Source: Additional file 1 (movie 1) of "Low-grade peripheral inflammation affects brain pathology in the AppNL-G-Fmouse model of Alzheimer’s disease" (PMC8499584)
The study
The authors ask how low-grade inflammation outside the brain bears on Alzheimer-type pathology, using App knock-in mice given LPS injections, plus cell cultures. In one culture part, they examine neurons exposed to the inflammatory cytokine IL-1β and to fluorescently labelled amyloid-β (Aβ1-42).

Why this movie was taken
It is the control of a set of three live-imaging movies; the other two receive labelled Aβ oligomers, after PBS or after IL-1β. Filmed here are primary cortical neurons from embryonic (E16-E18) mice, plated on poly-D-lysine; the genotype is not stated. The label PBS/PBS indicates PBS pretreatment (5 h) and then PBS again, with neither IL-1β nor Aβ. Single panel, greyscale transmitted light; no fluorescent marker is seen in the frames supplied. The printed clock runs from 0 to 1440 min (24 h) over 97 frames, so about 15 min per frame (inferred). Scale bar 20 µm.

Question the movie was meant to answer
How do the shape of the neurons and their processes behave over 24 h in culture without IL-1β or Aβ, as a baseline for the treated cultures?

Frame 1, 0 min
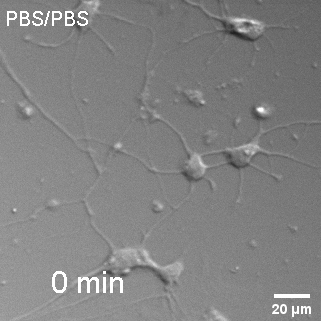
Embryonic cortical neurons are rebuilding a network here after being dissociated and plated. Each cell body makes and ships out membrane and proteins along neurites, whose shafts are held up by microtubules. At the tips, actin-rich growth cones pull against the poly-D-lysine surface and extend, turn or retract, so even a healthy arbor is expected to keep remodelling. This control asks how much shape change occurs over 24 h with neither IL-1β nor Aβ; without it, neurite loss or swelling in the treated cultures could not be attributed to them.

At the start the neurons look alive and polarised. Compact somata about 12-20 µm across, with crisp outlines, each bear several neurites, and two neighbouring neurons are joined by a pair of short processes. Several short neurites end in small flared tips, probably growth cones, while longer ones run over 50 µm and meet or cross others; whether these contacts are synapses cannot be told. Most shafts are continuous, with a few swellings that could be varicosities, cargo or attached debris. The larger, elongated mass may be two touching cells, and glia cannot be excluded without a marker. Rounded bodies and granular clumps between cells are probably remnants of cells that did not survive plating, so some loss predates filming.

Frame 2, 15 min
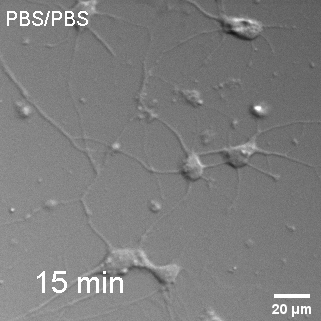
The neurons hold their overall architecture while remodelling their finest branches, the turnover expected of growth cones in a healthy arbor. Somata stay intact and the two joined neurons keep both connections, while tips move relative to fixed neighbours after a small field drift. The right-hand neuron of that pair sends its downward neurite about 5 µm further, as a thinner, bent tip, and its partner's stubby neurite changes from a flared end to a splayed one. Actin rearrangement probably drives both.

Other branches withdraw or thin. A fine neurite that met the partner's descending process now fades just short of it, and that process has lost its kink and runs straighter, as if the contact had been pulling on it. A thread too thin to see may still join them, so what has clearly gone is the tension. The upper-left neuron's curved neurite has lost or thinned roughly its outer 10 µm, leaving a small spot near its former tip, perhaps an adhering remnant. Without IL-1β or Aβ, then, branches already thin and shorten within 15 minutes, and isolated retraction alone would not indicate toxicity in the treated cultures.

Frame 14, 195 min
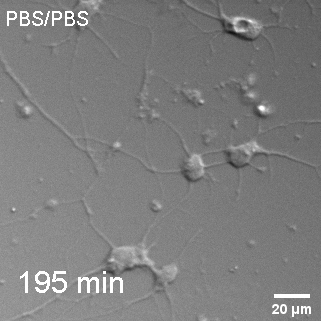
The neurons keep their somata and main shafts while redistributing growth among branches, so outgrowth and withdrawal run side by side over three hours. In the lower cell mass, the right-hand lobe rounds from a triangular outline yet sends out a fine new process roughly 20 µm long. The neighbouring lobe puts out short spikes, probably actin-based protrusions. Rounding here therefore looks like altered adhesion or tension rather than death.

The upper-right neuron makes and loses a contact. Its right-hand process extends by about 10 µm and around 135-150 min meets a growing tip that has come down from beyond the field, but by 165 min both have drawn back. Repulsion on contact is possible, though one event cannot separate it from chance. On the other side its long leftward neurite is replaced by shorter branches and a thin one curving upward. The pit in its soma widens; it could be the nucleus, a vacuole or a dip in the surface.

The right-hand neuron of the joined pair pulls its flared side neurite back to about half its length, and its downward neurite also ends shorter. The fine link between the long diagonal neurite and the lower cell's process thins but still reaches across. The upper-left neuron's curved neurite nearly regains its old tip by 120 min, then withdraws to a forked end. Both joined cells stay connected.

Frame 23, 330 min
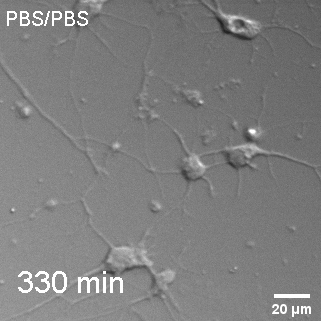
The network is still trading branches, with intact somata and main shafts. The left cell of the joined pair extends its splayed stub into a curved neurite about 10 µm longer, tipped by a probable growth cone. The upper-right neuron lengthens its right-hand process by over 10 µm and tapers toward its upper neurites, which have swung sideways, as if under tension.

The left cell's long link to the lower mass stays connected but becomes very thin along its middle, thick only near the mass, where the neighbouring lobe repeatedly sends a short spiky process up along it. The lower mass's new process fades and returns in the same way. At this thickness a fading line need not mean a broken one.

A bright rounded body, probably a dead-cell remnant, moves some 14 µm onto the right-hand joined neuron, nearly all between about 225 and 330 min. It has sat at the tip of a short process rising from that soma, and this process shortens as the body arrives, so the neuron probably adheres to it and reels it in. Debris nearby stays put, which argues against passive drift. A fine neurite lengthens beyond the body, while the curved rightward branch arising from the same process fades. Uptake is not shown.

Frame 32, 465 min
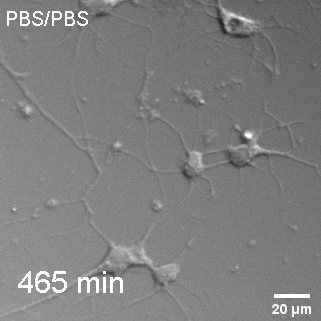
A growth cone now crosses the field fast enough to follow frame by frame. It appears beside the upper-right neuron by about 390 min as a broad, flat tip, narrows to a spindle as it passes beneath the soma, and by 465 min reaches the end of that neuron's lengthening lower neurite, over 50 µm in 75 minutes, or roughly 0.7 µm/min. It trails a thin neurite whose cell of origin lies beyond the field or is uncertain. It splays where it meets the neuron's short downward branch, then moves on, as if each neurite were a surface to test.

Another protrusion appears on the long diagonal neurite from about 435-450 min and has already shifted down the shaft by 465 min. It could be a new side branch or a second growth cone using the shaft as a track.

Elsewhere, the left joined cell's link to the lower mass stays thin but traceable, and the lower lobe's fine process grows back to about 25 µm. The forked side tip of the long diagonal neurite disappears. The upper-right neuron's right-hand process shortens by over 10 µm. The upper-left cell body shifts farther into view while its lower neurites shorten or thin, perhaps through altered traction. The rounded body now sits almost against the right-hand joined neuron, still with no evidence of uptake.

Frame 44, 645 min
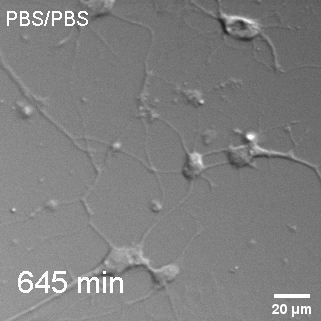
Two growth cones are travelling along other neurites, using them as tracks. The one that passed beneath the upper-right neuron pauses and turns at the tip of that neuron's lower neurite around 480-510 min, then heads rightward and leaves the field by about 585 min. The fine strand left beyond the tip is its trailing neurite, which also tightens into a line close under the soma instead of disappearing. Meanwhile the neuron's own lower neurite thickens.

The protrusion on the long diagonal neurite creeps about 15 µm farther down the shaft, with spiky edges that keep changing, which suits a growth cone crawling along a neighbour better than separate branches forming and vanishing. Growth cones are known to latch onto another axon's shaft and move along it [PMC5478281].

The right-hand joined neuron thickens its main rightward process while its soma's downward neurite shrinks to a barely visible strand and much of its upper branching fades. This fits competition for membrane and cytoskeletal supply, although bundling along the shaft could also thicken it. Its partner shortens its curved neurite, while the link to the lower mass fluctuates near visibility and is smooth and continuous by 645 min. The upper-right soma becomes more oval around a wider pit, but with active outgrowth this alone does not indicate death.

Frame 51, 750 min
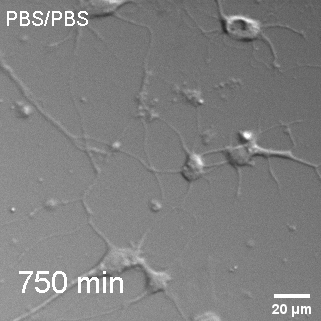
A growth cone completes its ride along the long diagonal neurite. The protrusion speeds up after 645 min, covers about 29 µm of shaft by 735-750 min (near 0.3 µm/min), and comes off the end as a thick stub on its own course. Actin waves, growth-cone-like swellings that run out along a neurite, could look similar, but in cultured hippocampal neurons they travel at 2-3 µm/min [PMC4805541, PMC5741660], several times faster, so a second neurite guided by the first is the better reading.

The right-hand joined neuron refills its downward neurites. The one below its soma, a barely visible strand at 645 min, is a full process again by 675 min, and the one on its thick process also strengthens; both reach about 17-20 µm. Such speed suits retained strands re-entered by membrane and microtubules.

Its partner's link to the lower mass thins to a faint trace around 705-765 min, though a strand still spans it, while the mass puts out short spikes where it attaches. The mass's right-hand lobe turns angular again as its long upward neurite thins but persists, so its rounding was reversible. The upper-right neuron strengthens its right-hand process, now flared at the tip. Another cell body, of unknown type, enters from below, probably by migrating.

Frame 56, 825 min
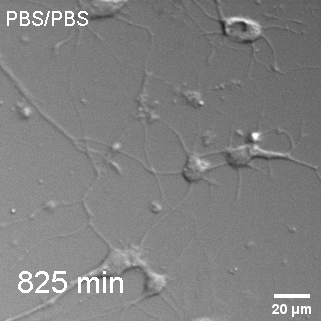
The growth cone that left the long diagonal neurite now advances over open substrate. It splays, then draws into a compact spindle about 10 µm further out, trailing a thin neurite, the alternation expected of a tip that spreads to probe and narrows to move.

The neurons around it explore through fine side branches while their trunks hold. The right-hand joined neuron's upper side branch bends onto its own thick process, closing a loop that lasts to 825 min. Self-crossing is as likely as adhesion. The downward neurite on its thick process shortens by at least a third, while the one below its soma holds. The left cell's link to the lower mass becomes easier to see again, which fits a surviving strand refilling.

The left cell also changes shape: the side of its soma facing its partner bulges and by 825 min shows a small central pit, like that in the upper-right neuron. A shifting nucleus, a vacuole or raised membrane could each cause it.

The upper-right neuron sends a fine branch roughly 15-20 µm downward, and its flared right-hand process thins and splits. The rounded body shifts about 4 µm rightward, away from a small separate particle that has lain beside it, so it moves as a whole and is not yet engulfed. The cell that appeared from below moves out again.

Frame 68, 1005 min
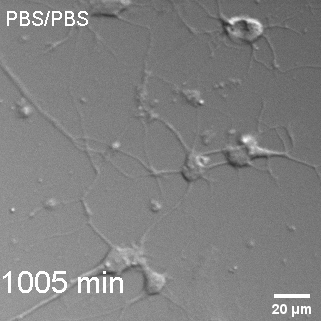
The advancing growth cone turns exploration into contact. Its fingers first touch the left joined cell's leftward neurite around 915 min, it swings away as a long spindle at 945 min, and by 975 min its neurite bends to reach that neurite where the descending process crosses it. By 1005 min the leftward neurite is thicker between this crossing and the left cell's soma, so the growth cone probably now follows it as it followed the long diagonal neurite. Touching, leaving and returning suggests selective adhesion rather than chance overlap, but a synapse cannot be inferred.

The left cell's link to the lower mass strengthens from about 900 min into a smooth shaft, while the fine branch beside it fades.

The right-hand joined neuron thins its soma's downward neurite to a faint trace, while the one from its thick process lengthens. Its upper loop opens from about 945 min into several branches, so that closure was temporary. The rounded body now presses broadly against this neuron's shaft, probably by adhesion; uptake remains unproven.

The upper-right neuron strengthens a leftward branch. The cell below re-enters by about 840-855 min, sends a spike upward at 870 min and leaves by 945 min, suggesting repeated movement rather than one-way migration. All the main somata persist without obvious collapse.

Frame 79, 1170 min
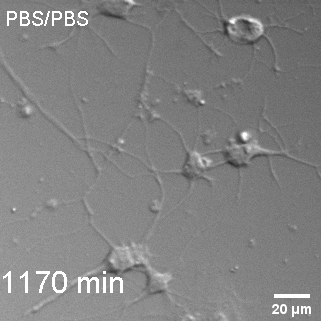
Two growth cones now use existing neurites as rails. The one that reached the left joined cell continues along its leftward neurite, whose thickened stretch extends about 15 µm to the soma by roughly 1035-1050 min.

A second flared swelling leaves the lower mass near 1035 min and climbs the left cell's link at about 0.15 µm/min. By 1110-1125 min it reaches a rounded remnant beside the link, and instead of following the left cell's branch it takes the fine descending process there. That process thickens from the remnant upward, and by 1170 min the thickening nears the crossing with the leftward neurite. The link below now leads mainly into this route, while the left cell's own portion thins again. Growth from the mass is thus the better reading than the descending process growing down; transported cargo would normally travel far faster. A synapse cannot be inferred.

The right-hand joined neuron regrows a downward neurite of about 20 µm and simplifies its upper branches. The rounded body comes off its shaft as a compact sphere beside the soma, which weakens the case for uptake so far. Near the upper-right neuron, a neurite of uncertain origin advances about 20 µm. The mass's thick outer process draws its end inward. Somata remain intact.

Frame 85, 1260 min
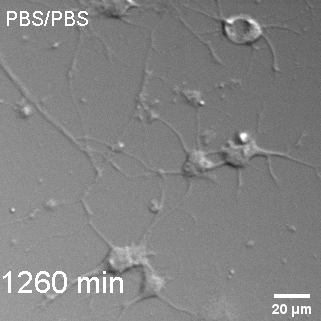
The neurons revise the contacts they had just built, without any visible collapse. The descending process fades above the left joined cell's leftward neurite between about 1245 and 1275 min, yet its lower part persists past the rounded remnant toward the mass. That part fits the route the mass's growth cone took, now held from below, though a strand too thin to see could still link it above. From 1185 to 1245 min further small swellings and flared membrane ride the lower track, which slims by 1260 min.

The upper-left neuron switches growth from one branch to another. A blunt tip emerges from its soma by about 1215 min and runs down a fine strand already there, about 13 µm between 1245 and 1260 min, as a growth cone or actin wave on an existing rail. Over the same step its curved neurite collapses into a rounded bulb on a thin stalk, several µm short of its old tip, as retracting neurites do. The coincidence suggests shared supply, but one event cannot show it.

The right joined neuron trims its upper branches but keeps both downward neurites, while its lower bridge to its partner thickens. The mass retracts its thick outer process further, as its right lobe elongates and strengthens a lower process.

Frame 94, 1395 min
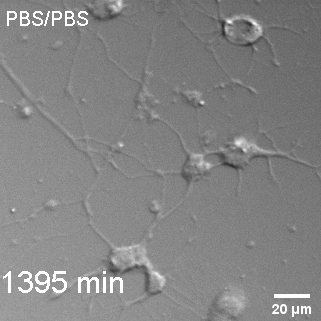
The neurons extend new branches and join them, so this untreated network is still building after almost a day. The left joined cell pushes out a neurite beneath its partner at 1275 min, some 20 µm long, and by 1290 min its end meets the partner's soma, making a third bridge that lasts to about 1335 min and is gone by 1365.

Near the upper-right neuron, a neurite advances about 25 µm behind a tip that flares around 1320 min, probably a growth cone. At 1350 min it forms a continuous line with the right-hand joined neuron's upper branch, but by 1365-1380 min it has withdrawn, a contact tried and dropped within half an hour. The upper-left neuron extends another growth cone that reaches the descending process beside the granular debris by 1365 min; whether it adheres is unknown.

The left joined cell's link to the lower mass thins to a trace around 1305-1320 min, then becomes a thicker, continuous shaft from 1350 min. Such fast recovery suits a surviving strand refilling, although tension or bundling could also sharpen it.

The rounded body loses its separate outline against the right-hand soma from about 1350 min. Uptake is possible, though flattening or lying over the cell would look similar. The lower mass narrows to a slim neck, favouring two joined cells. A blurred, rounded body of unclear identity appears from below, probably above the focal plane.

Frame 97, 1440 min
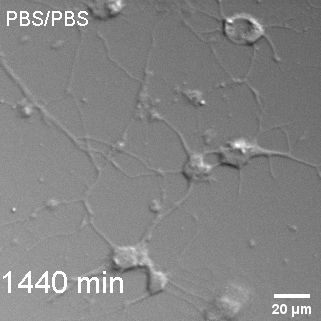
The neurons end the day still bringing growing tips onto neighbouring branches, with no sign of the network degenerating. The neurite below the upper-right neuron turns downward by 1425 min and by 1440 again forms a nearly continuous line with the right-hand joined neuron's upper branch, spanning roughly 15-20 µm. This repeats the contact dropped after 1350 min along much the same path, so a thin strand may have remained to guide it, or the two branches may simply have met again. The upper-right neuron's fine downward process lengthens to join the same neurite. Whether these contacts adhere or form synapses cannot be told.

Beside the lower mass, a thin neurite that has long run to the mass's upper process widens at this junction into a bright, flared patch by 1425 min, probably actin-rich membrane spreading where the two meet. Whether it belongs to the neurite or the process is unclear.

The right-hand joined neuron rearranges its upper branches into an arch and slightly shortens one downward neurite. The blurred body from below becomes broader and more irregular, perhaps a cell settling and spreading. Over 24 h, the control therefore combines persistent somata and main trunks with continual turnover of fine branches.

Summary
Cultured cortical neurons keep a microtubule-supported framework while actin-rich tips test the surface and use neighbouring neurites as tracks. From 0 to 330 min, the joined pair and lower mass kept their bodies and most trunks, while fine branches lengthened and withdrew. From 390 to about 585 min one growth cone crossed beneath the upper-right neuron, over 50 µm in 75 min, and left the field trailing a thin neurite. From about 435 min another crept down the long diagonal neurite, came off its end by 750 min, met the left joined cell's leftward neurite at 975 min, and appeared to follow it to the soma by about 1050. Between 1035 and 1170 min a swelling climbed from the lower mass along the left cell's link and then onto a crossing process. The link itself thinned and thickened but kept a visible strand. Some larger processes also changed: the mass's thick outer process had drawn in by 1260 min, and the upper-left neuron lost its curved neurite. New contacts were brief or repeated: a third bridge between the joined cells (about 1290-1335 min), and a line to the right-hand joined neuron at 1350 and again near 1440. Synapses could not be identified.

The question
The movie answers this partly. Without IL-1β or Aβ, the followed neurons keep their somata and most trunks for 24 h, while fine branches turn over continually, as the frames at 0, 330, 750, 1170 and 1440 min show. Somata also shift and change outline, and occasional thicker processes retract, so neither a lost branch nor a rounder soma alone would indicate toxicity. No widespread beading, fragmentation or collapse appears. By contrast, both treated movies of the set contain somata that shrink or turn granular and neurites that break into beads by 960-1440 min, with labelled Aβ gathered on cells. The baseline remains limited: each condition is one field with few cells, some strands fall near visibility, cell type is unmarked, and fast events pass between frames 15 min apart. Whether IL-1β worsens the effect of Aβ needs replicates and counts.

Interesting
First, at least two growth cones or swellings travelled along other neurites at about 0.15-0.3 µm/min (435-750 and 1035-1170 min). This is well below the 2-3 µm/min reported for actin waves in hippocampal neurons [PMC4805541, PMC5741660], so growth along a neighbouring neurite is likelier (moderate confidence). Labelling single neurons and actin, imaged each minute, would distinguish these.

Second, a bright rounded body at the tip of a short process was drawn about 14 µm onto the right-hand joined neuron, mostly between 225 and 330 min, and lost its separate outline from 1350. Traction probably drew it in (moderate confidence); uptake is uncertain (low confidence). Labelled debris, a pH-sensitive dye and confocal sections would test engulfment, with markers for neurons and glia.

Third, the upper-right soma widened from a spindle to a broad oval, its short axis growing from about 12 to 17 µm at a steady length near 22 µm, while a central pit widened from about 5 to 11 µm and its neurites still grew. The left joined cell gained a smaller pitted bulge from about 825 min. Altered tension, nuclear position or a vacuole could explain these; the change is clear, its cause uncertain. Nuclear, membrane and viability dyes would separate these from early injury.

